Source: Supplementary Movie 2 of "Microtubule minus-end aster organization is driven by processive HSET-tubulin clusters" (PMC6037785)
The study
The authors purify the human minus-end-directed kinesin-14 motor HSET (KIFC1) and truncated versions of it, mix them with microtubules in flow chambers, and test how the motor arranges microtubules into larger structures.

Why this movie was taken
It is a cell-free assay with preformed, nongrowing microtubules stabilized by GMPCPP (1 µM polymeric tubulin, bovine brain, 10% Alexa594-labeled, magenta), without added soluble tubulin. EGFP-tagged HSET constructs are green; overlap of the two colours looks white. Four panels, one construct each: top left, full-length EGFP-HSET; top right, EGFP-HSETdelMotor (motor domain deleted); bottom left, EGFP-HSETdelTail (N-terminal tail deleted); bottom right, EGFP-HSETDoubleTail (motor domain replaced by a second tail). Constructs are at 100 nM, except delTail at 20 nM. ATP is present. Wide-field fluorescence, 20x lens, 37 °C, one frame every 15 s for 30 min; the printed clock is min:sec. Filming began soon after the motor was added and the chamber sealed. Scale bar 100 µm.

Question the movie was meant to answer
How, if at all, does the arrangement of preformed microtubules change over time with each construct, and where is the EGFP signal?

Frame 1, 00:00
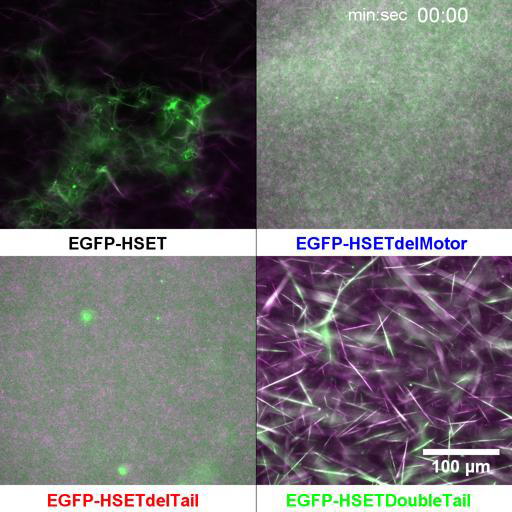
HSET is a kinesin-14 homodimer. Its C-terminal motor domains use ATP to drive movement toward microtubule minus ends, while its N-terminal tails bind a second microtubule without ATP, so HSET can crosslink two filaments and, acting in numbers, slide them. A lone kinesin-14 dimer is nonprocessive and moves processively only when oligomerized (PMC13265731). In dividing cells this activity helps focus spindle poles. Here the GMPCPP microtubules neither grow nor have soluble tubulin to recruit, so any order must come from rearranging existing polymer. The truncations ask whether that needs the motor, the tail, or merely two binding sites.

Filming began after mixing, so the constructs already differ. Full-length HSET has gathered microtubules into a tangled network of curved bundles, with EGFP concentrated in knots and small ring-like clusters and sparser on the surrounding filaments. This uneven enrichment would fit motors accumulating where minus ends meet, but polarity is not visible and one frame cannot show transport. DoubleTail has built straight, needle-like bundles tens of micrometres long, pointing in many directions and carrying EGFP along their length: crosslinking without a motor. With delMotor or delTail, microtubules and EGFP remain a fine, nearly uniform haze, so one microtubule-binding end per subunit has not produced visible bundles; delTail is also fivefold more dilute. Its few bright EGFP spots are probably protein aggregates.

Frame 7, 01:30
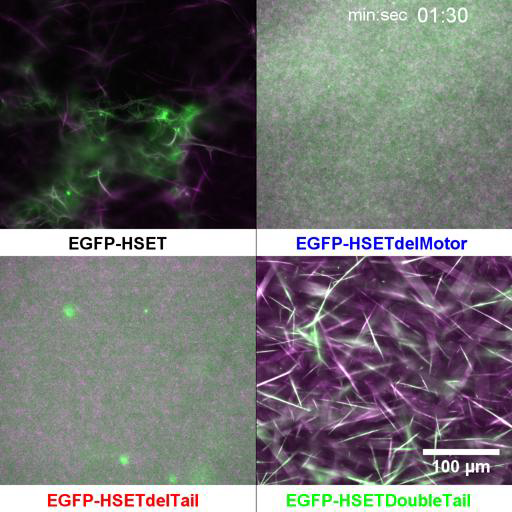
Full-length HSET is still remodelling its network, while the motorless DoubleTail bundles barely rearrange. The HSET network drifts as a whole, but its upper strands move further than its lower part, so it has drawn together slightly. The two bright EGFP knots also sit a little closer. This would fit motors pulling on one microtubule while their tails hold another, though drift, rotation or focus could contribute; the whole network blurs in this interval, which probably explains why a ring-like cluster below the knots loses its outline. Around the network, microtubule bundles now converge at a few small foci with little EGFP, perhaps because most of the motor is held in the central mass.

DoubleTail bundles keep most of their angles and crossings while being carried about 15 µm together, as expected for crosslinks that cannot step in fluid that is still settling. Some look sharper, probably from settling into focus.

With delMotor or delTail, microtubules remain dispersed. Two delTail aggregates drift sideways and a third mainly upward, as expected for separate particles in flowing fluid; aggregates at different depths could do this whether or not a network were present.

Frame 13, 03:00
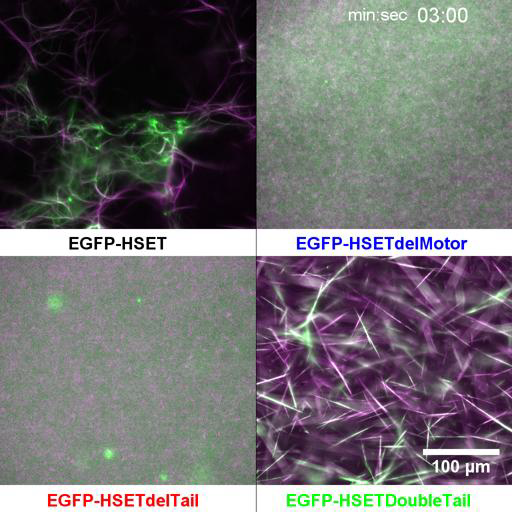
Full-length HSET continues to pull its microtubules into a connected, slowly tightening network. The upper EGFP-rich knots have moved toward the lower-left knot, shortening that span by roughly 15 µm, although the two bright upper knots have hardly come closer to each other. Shrinkage of some spans but not others would fit motors sliding crosslinked bundles while parts of the network resist, though drift and tilt could contribute. Bundles now link the mass to neighbouring microtubule-rich foci across nearly empty gaps. Many strands sharpened abruptly early in the interval, so much of this apparent new detail is refocusing, not assembly. EGFP remains concentrated in the central mass.

DoubleTail bundles keep their shapes and junctions and mostly shift together, by about 10 µm more, so crosslinking alone still produces no contraction.

With delMotor or delTail, no bundles appear. The delTail aggregates now drift in a similar direction, probably with fluid flow, so their motion says little about whether a network holds them; the unchanged haze is the better evidence that none has formed.

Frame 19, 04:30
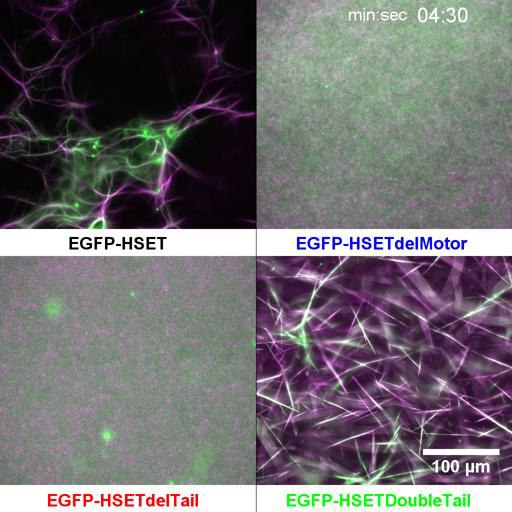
Full-length HSET is now clearly contracting its network, on stronger evidence than before: the upper-right EGFP knots and the lower-left knot move toward each other, which drift alone cannot produce. That span shortens by about 20 µm. A small EGFP spot below the upper knots and the outer microtubule foci above also close on the lower-left knot, with longer spans generally losing more length, roughly 10-15% each. Such distributed shortening fits motors sliding overlaps throughout a connected network, so small movements add up across it. The outer foci move inward through the bundles that join them, and a nearly empty space remains between those bundles. EGFP still marks the central mass most strongly; one knot now resolves as a ring, perhaps partly through focus. Microtubule polarity remains unseen, so minus-end clustering is still an inference.

DoubleTail bundles keep their arrangement apart from slight drift: crosslinks hold, but nothing pulls. With delMotor or delTail, microtubules remain an unbundled haze.

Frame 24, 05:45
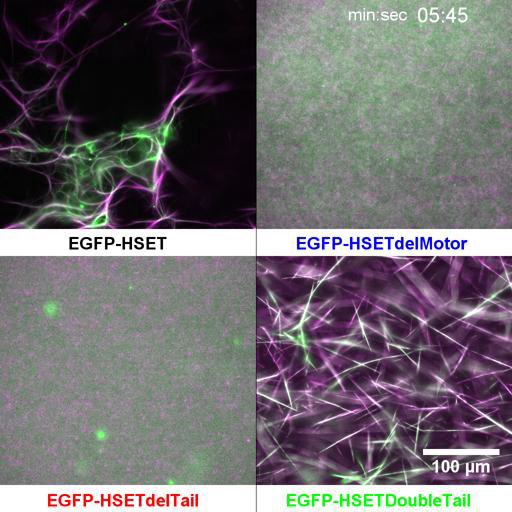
Full-length HSET keeps contracting its network, now drawing the outlying microtubule foci in along with the EGFP-rich core. The span between the right-hand upper knot and the lower-left knot shortens by a further 10-15 µm, and the outer focus to the upper right closes on that lower knot by about 20 µm, or roughly 0.3 µm/s. Full-length Ncd, a related kinesin-14, slides crosslinked antiparallel microtubules at about 0.06 µm/s (PMC5992172), so this speed probably sums many sliding overlaps in series. Bundles fanning out from the right-hand knot swing upward and gather into a steeper, tighter cable, as expected if they align under tension and zipper together, and the empty gap beside them narrows. The ring-like knot at their base becomes elongated, perhaps stretched by that pull, though tilt or focus could contribute. EGFP remains strongest in the core.

DoubleTail bundles hold their angles and crossings, and delMotor and delTail microtubules stay dispersed, so contraction still appears only with full-length HSET.

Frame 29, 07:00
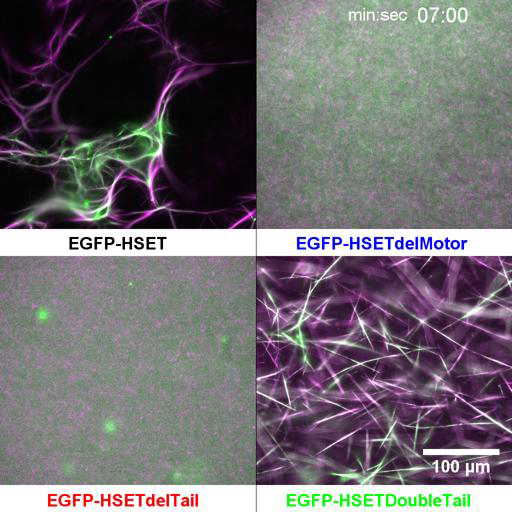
Full-length HSET is still contracting its network, but the EGFP-rich core now shortens less than its outer connections. The upper-right outer focus closes on the lower-left knot by about 15 µm, while the span between the right-hand and lower-left knots loses only 5-8 µm and the core's upper width hardly changes. Dense crosslinking may make the core resist compression, or its motors may have less overlap left to slide.

The fan above the right-hand knot narrows into a tighter cable, supporting zippering under tension. A microtubule-rich bundle also enters from beyond the lower-right edge, so the pull probably extends outside the field. The opening in the lower-left ring narrows as the ring flattens, perhaps squeezed by shortening bundles, though tilt or defocus could contribute.

DoubleTail bundles keep their junctions, and delMotor and delTail microtubules remain dispersed. The delTail aggregates again drift in different directions, so they are not embedded in one connected network, though flow at different depths could also separate them.

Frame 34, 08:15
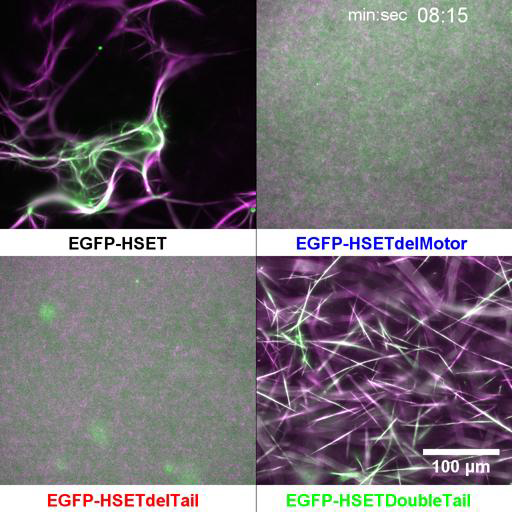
Full-length HSET is still contracting its network, now mainly from top and bottom. The upper foci are carried down and toward the left as the lower-edge bundles rise, shortening that overall span by roughly 20 µm. The arm linking the right-hand knot to the microtubule junction below shortens by about 15 µm, yet the right-hand and lower-left knots get no closer. This strengthens the case for a resistant core fed by still-sliding outer bundles. The lower-left ring collapses into a dense, U-shaped bundle, as expected if crosslinked microtubules are being packed together, though focus could add to this.

The contraction draws more of the lower edge into view. At the lower left, bundles converge and splay at a junction with EGFP at its centre, so not all peripheral foci are EGFP-poor. At the lower right, a compact EGFP spot lies beside a mesh of bundles rather than at their convergence and may be an aggregate. The left junction would fit HSET gathering minus ends, but it stays tied into the network and polarity remains unseen, so it is not a separate aster.

DoubleTail bundles hold their arrangement, and delMotor and delTail microtubules stay dispersed.

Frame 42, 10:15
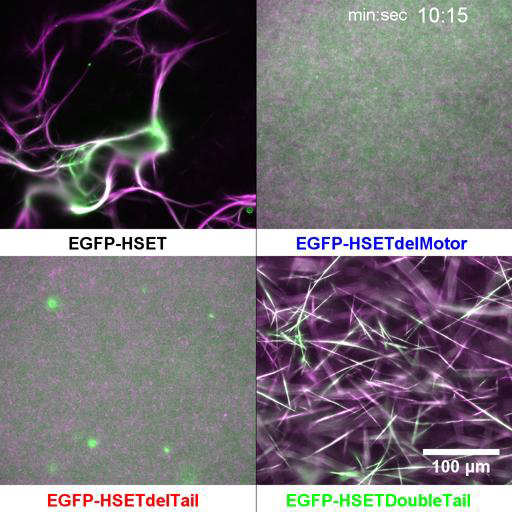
Full-length HSET keeps reeling in the periphery while its core holds its span. The upper foci move down toward the core. The thin microtubule strand that bridged from the upper-left bundles to those foci has lost its far end: beyond the compact EGFP spot on it there is now a dark gap, even though the strand itself has come back into focus. The spot marks the strand's free tip and travels about 25 µm toward its base in 2 min. Crosslinked overlaps in the bridge have probably slipped apart, freeing the remainder to be drawn in, though a dim link outside the focal plane cannot be excluded. By contrast, the right-hand and lower-left knots barely approach, and the cable to the upper-right focus hardly shortens. The core's upper strands gather into one thicker bundle, consistent with motor sliding and tail crosslinking packing microtubules together; defocus late in the interval blurs the core as outer bundles sharpen and exaggerates this, so the network spans depth and could also tilt.

The EGFP spot near the lower-right edge blurs into a hollow disc while neighbouring microtubules sharpen, so it lies at another depth from them and is probably an aggregate.

DoubleTail bundles keep their junctions. DelMotor and delTail microtubules remain dispersed, with delTail aggregates drifting independently.

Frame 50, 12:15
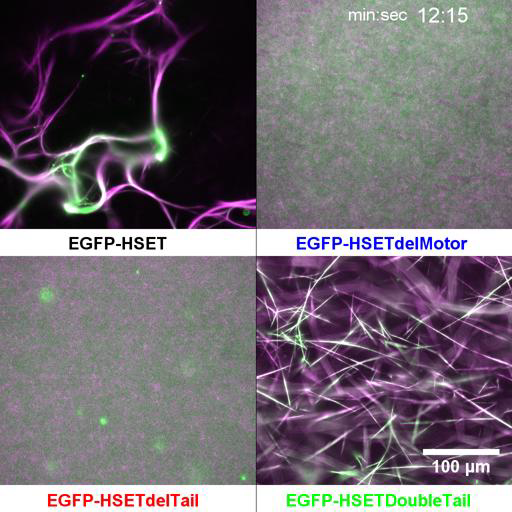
Full-length HSET is still pulling, but its network now redistributes tension between arms more than it shrinks as a whole. The thin upper-left strand clearly shortens: its EGFP-marked free tip retracts roughly 17 µm in 2 min toward a base that hardly moves, and the gap between the tip and the upper foci widens by a similar amount.

The right-hand EGFP knot narrows and moves downward, away from the upper-right focus, and the cable between them lengthens by up to 10 µm. The lower arms are probably winning a tug-of-war, letting crosslinked microtubules in that cable slip, though tilt could contribute. The lower knot and junction shift left while a looped lower-left arm straightens, as expected under tension. The core's span still barely changes, but its upper strand bends into a wave, perhaps buckling under compression, and inner strands gather into thicker EGFP-rich bundles; refocusing sharpens both.

DoubleTail bundles remain fixed, and delMotor and delTail microtubules stay dispersed, so no comparable remodelling appears without both motor and tail.

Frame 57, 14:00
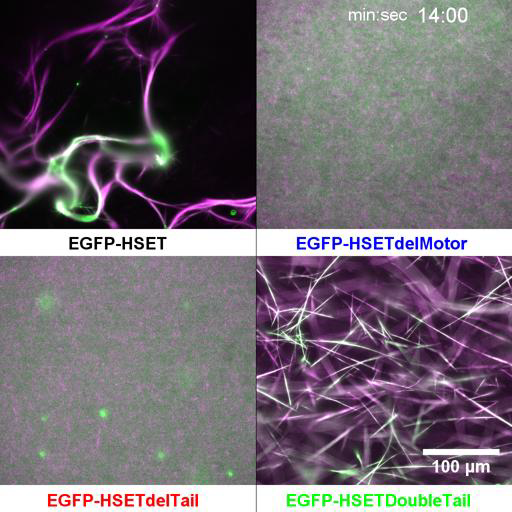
Full-length HSET is still pulling its network around, but the core now stretches as well as resisting shortening. The EGFP-rich left-hand side of the core, including the knot above the lower-left U, moves left while the right-hand knot barely moves, so the core's upper span lengthens by roughly 10-15 µm. The junction below shifts left by nearly 20 µm, away from the right-hand knot. Bundles running off to the left are probably winning the tug-of-war, with crosslinked microtubules in the core slipping or uncurling; late refocusing blurs that side and limits measurement.

Fine spikes radiate from the right-hand knot's lower end, as expected if microtubules splay from a motor-rich centre, though polarity remains unseen. The lower-right EGFP spot travels left with the nearby bundle, so it may be attached to it; its hollow outline is defocus rather than structure. The upper-left strand's EGFP tip retracts another 10-15 µm, partly because its base shifts too.

Most DoubleTail bundles stay fixed, but beside the EGFP-rich cluster one swings through about 5 µm and comes closer into line with its neighbour, probably by crosslinks zippering them without a motor. DelMotor and delTail microtubules remain dispersed.

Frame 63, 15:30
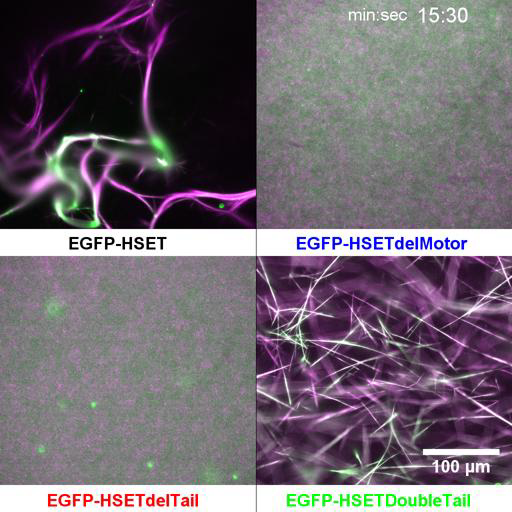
Full-length HSET is still contracting its network, but mainly by hauling in the lower-right arm, while the core is pulled taut rather than shortened. That arm's bundle junction at the lower edge and its EGFP spot move up and left together, about 18 µm in 90 s; this further supports the spot being attached. The junction below the core shifts left by about 15 µm, again away from the right-hand knot, so most of the arm is being carried along, with only slight shortening within it.

The wavy upper strand straightens into segments that meet at sharp corners where other bundles join, and the U's right limb straightens as its base moves down. Crosslinked junctions probably transmit the motors' pull between bundles, replacing the earlier buckling. Spikes around the right-hand knot are clearer, consistent with microtubule ends splaying from a crosslinked knot, though focus may contribute and the knot remains one node of the network, not a free aster. The upper-left strand now mostly swings rather than retracts.

DoubleTail bundles stay fixed, and delMotor and delTail microtubules remain dispersed.

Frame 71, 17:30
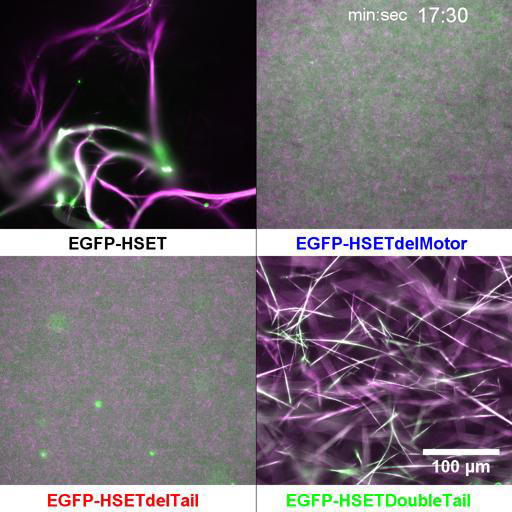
Full-length HSET is still contracting the lower-right part of its network, now by real shortening as well as carriage. The lower-right EGFP spot, sharp and compact now that it is in focus, and the nearby lower-edge junction move about 20 µm or more to the left, while the foot of the U shifts slightly right to meet them. Drift alone cannot produce that convergence. The arm's separate strands gather into one thick bundle, consistent with motors sliding microtubules while crosslinks zipper them together. EGFP overlap also increases along the bundle beside the U, probably as motor-rich and microtubule-rich bundles pack together.

The core is stretched again: its upper strand and left corner rise about 10 µm as the right-hand knot drops by a similar amount. The cable above that knot straightens, as expected under opposing pulls. The knot's spikes fade and the U's base blurs, probably through defocus. The upper-left EGFP tip moves outward, so its earlier retraction has not continued.

DoubleTail bundles stay fixed, and delMotor and delTail microtubules remain dispersed.

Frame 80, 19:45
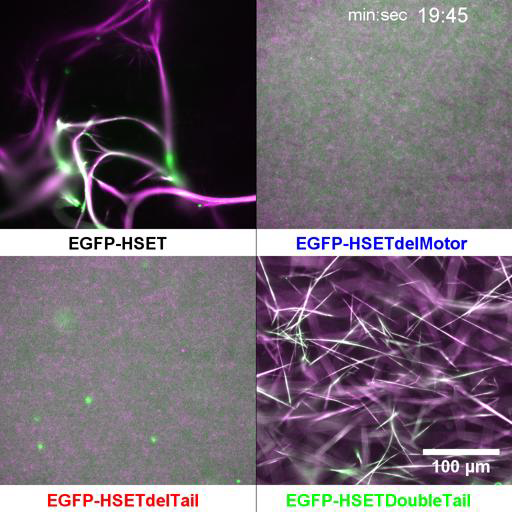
Full-length HSET is still pulling parts of its network together, now mainly by drawing the right-hand EGFP knot toward the lower-right bundle. The knot descends about 12 µm and its lower end appears to reach that bundle, although overlap at different depths could mimic contact. Meanwhile the core's left corner rises about 10 µm, so its upper span lengthens again, and the cable above the knot also stretches. Motors in the lower arms are probably still winning, while overlaps elsewhere slip.

Bundles also keep merging. The lower-right arm's split strands zip into one thick cable, and small EGFP clusters left of the U's thick limb move roughly 10 µm toward it. This fits motors sliding microtubules while tails hold them side by side. Sharper core strands partly reflect refocusing. The upper-left EGFP spot moves another 20 µm outward while it blurs and the strand that carried it fades from view, so it may have come loose and no longer reports that strand's length.

DoubleTail bundles stay fixed, and delMotor and delTail microtubules remain dispersed.

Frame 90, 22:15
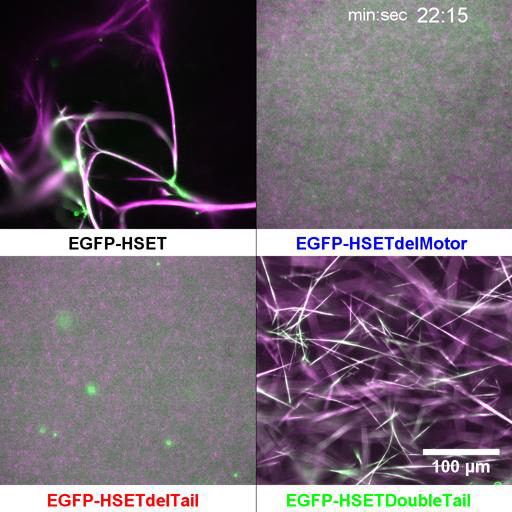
Full-length HSET is now pulling the right-hand part of its network taut and joining it to the lower bundle. The right-hand EGFP knot extends downward into a forked EGFP-rich sleeve that meets the thick lower bundle at a narrow angle, in the same focus, which makes the suspected contact more convincing. Motors and tails probably zip the converging bundles together from that fork. The strand entering the knot from the core straightens, and the arch of the thick bundle flattens as its three-way junction shifts about 20 µm down and left, as expected if slack is being taken up under tension. The upper strand stays bowed and carries less tension, though it blurs as the cable sharpens, so tilt contributes. Short spikes splay from the core's left corner, again aster-like, with polarity unseen.

The upper-left EGFP spot drifts further outward with no visible strand, so it may be a loose aggregate and weak evidence for retraction or extension.

DoubleTail bundles stay fixed, and delMotor and delTail microtubules remain dispersed.

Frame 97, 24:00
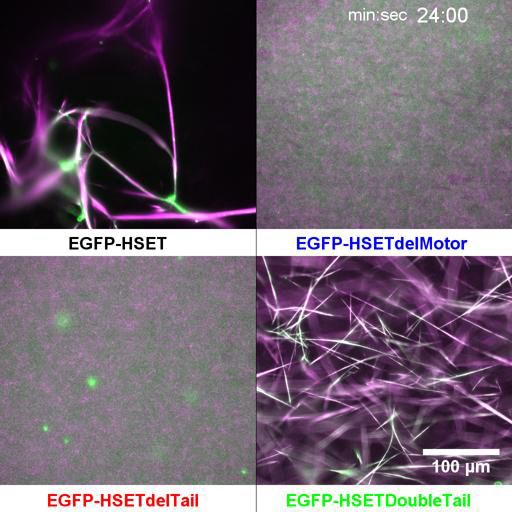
Full-length HSET is still pulling its network downward, and the core's right side is now stretching rather than shortening. The right-hand EGFP knot descends about 24 µm in 105 s. The lower bundle also drops and its arch straightens, so much of this is joint movement, but the gap between them still narrows slightly. The cable above the knot and the diagonal strand from the core each lengthen by nearly 20 µm. The cable's upper end hardly moves, whereas the diagonal's far end shifts about 13 µm toward the U's thick limb as the fork there closes, so the diagonal gains length at both ends.

The diagonal strand also becomes dimmer at its centre line but slightly broader, so its microtubule content per cross-section shows no clear loss. It may be lengthening as strands from the closing fork zip into it, as its crosslinked overlaps slip, or both; tilt and focus limit the choice. The EGFP sleeve still runs into the lower bundle beside a faint side branch that was already there, which fits continued zippering but does not prove it.

DoubleTail bundles stay fixed, and delMotor and delTail microtubules remain dispersed.

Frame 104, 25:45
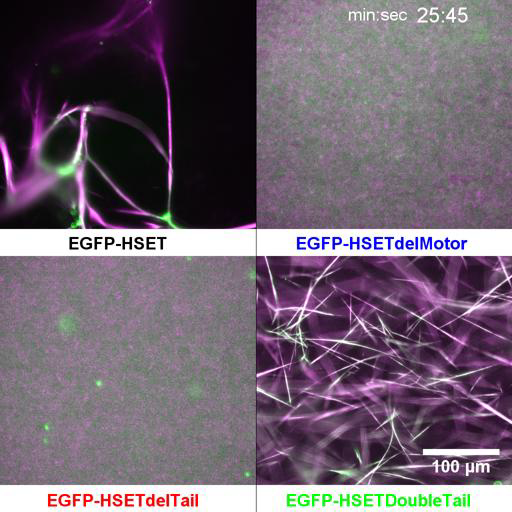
Full-length HSET keeps hauling its right-hand EGFP knot and the lower bundle downward together, while the upper-right focus hardly moves, so this is not drift of the whole network. The knot descends steadily, about 23 µm in 105 s, and most of the lower bundle leaves the field, so whatever pulls it lies out of view. The cable above the knot lengthens by nearly 20 µm, mostly within a thin neck between the knot and the place where the arched strand joins. Microtubule overlaps are probably slipping in that neck, where few crosslinked filaments seem to carry the load.

The core's forked strand folds against the U's thick limb, as expected if crosslinks zip the bundles together, though tilt could mimic this. The diagonal strand lengthens less than before and now bows, so it is probably not under high tension.

DoubleTail bundles stay fixed. DelMotor and delTail microtubules remain dispersed. Most delTail aggregates drift the same way, at different speeds, as separate particles in a slow flow would.

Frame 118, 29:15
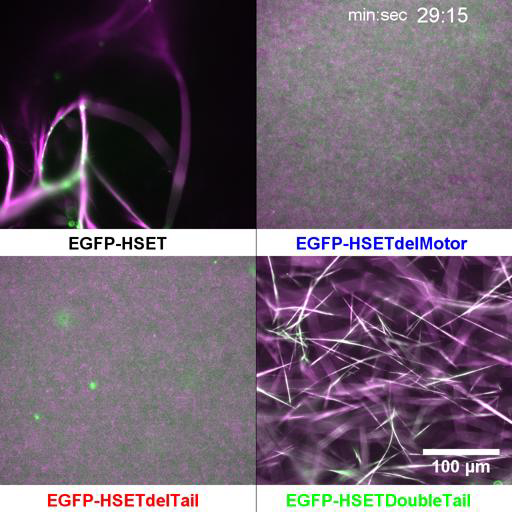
Full-length HSET is still remodelling its network, but the right side now pulls more weakly and yields. The right-hand EGFP knot descends at roughly half its earlier rate before leaving the field, and the neck above it lengthens by about 10 µm by 27:30, supporting slipping overlaps. The long cable above bows outward by about 20 µm instead of staying straight, as expected if slippage slackens it, though flow or tilt could contribute; its later broadening is defocus.

The core's EGFP-rich loop stretches: its base drops about 20 µm while its apex rises only a little. The folded strand merges into the thick limb as one straight bundle, supporting crosslinked zippering. The diagonal strand straightens, so it may be taking up load again. Refocusing reveals EGFP dots along the loop.

DoubleTail bundles stay fixed, and delMotor and delTail microtubules remain dispersed. Over half an hour, crosslinking alone bundles this polymer, but active network remodelling appears only with motor and tail together.

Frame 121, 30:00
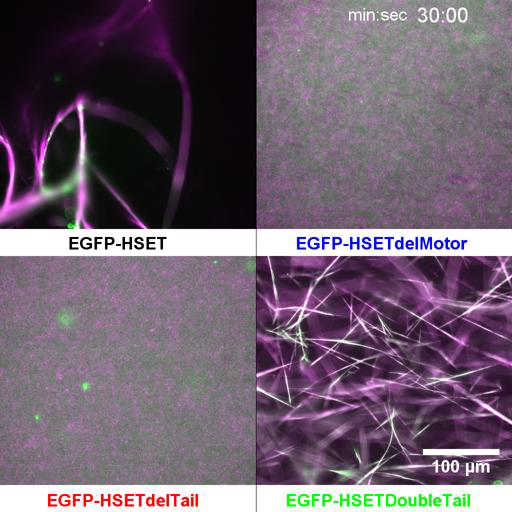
Full-length HSET is still deforming its network, though little moves in these last 45 s. The lower edge of the core's EGFP-rich loop drops about 5 µm while its apex stays level and shifts only slightly left, so the loop keeps elongating. The lower bundles are probably still pulling on it, with crosslinked microtubules slipping, although tilt could contribute because the loop's base is blurred. The diagonal strand holds its course, and the long right-hand cable bows only slightly further, so neither clearly shows a change in load. EGFP remains richest along the loop and thick limb and weaker on the outer bundles.

After 30 min HSET has left a few long, joined cables and not one isolated radial aster. With 20 µM soluble tubulin the same motor turns GMPCPP microtubules into compact asters with EGFP at their centres (Supplementary Movie 6), so lone motor crosslinks can contract this polymer but probably hold minus ends too briefly to focus them.

One delTail aggregate drifts about 10 µm while its neighbours barely move, so they share no stiff network. The delMotor and delTail microtubules end dispersed, and DoubleTail bundles end fixed. The delTail comparison stays limited by its lower dose.

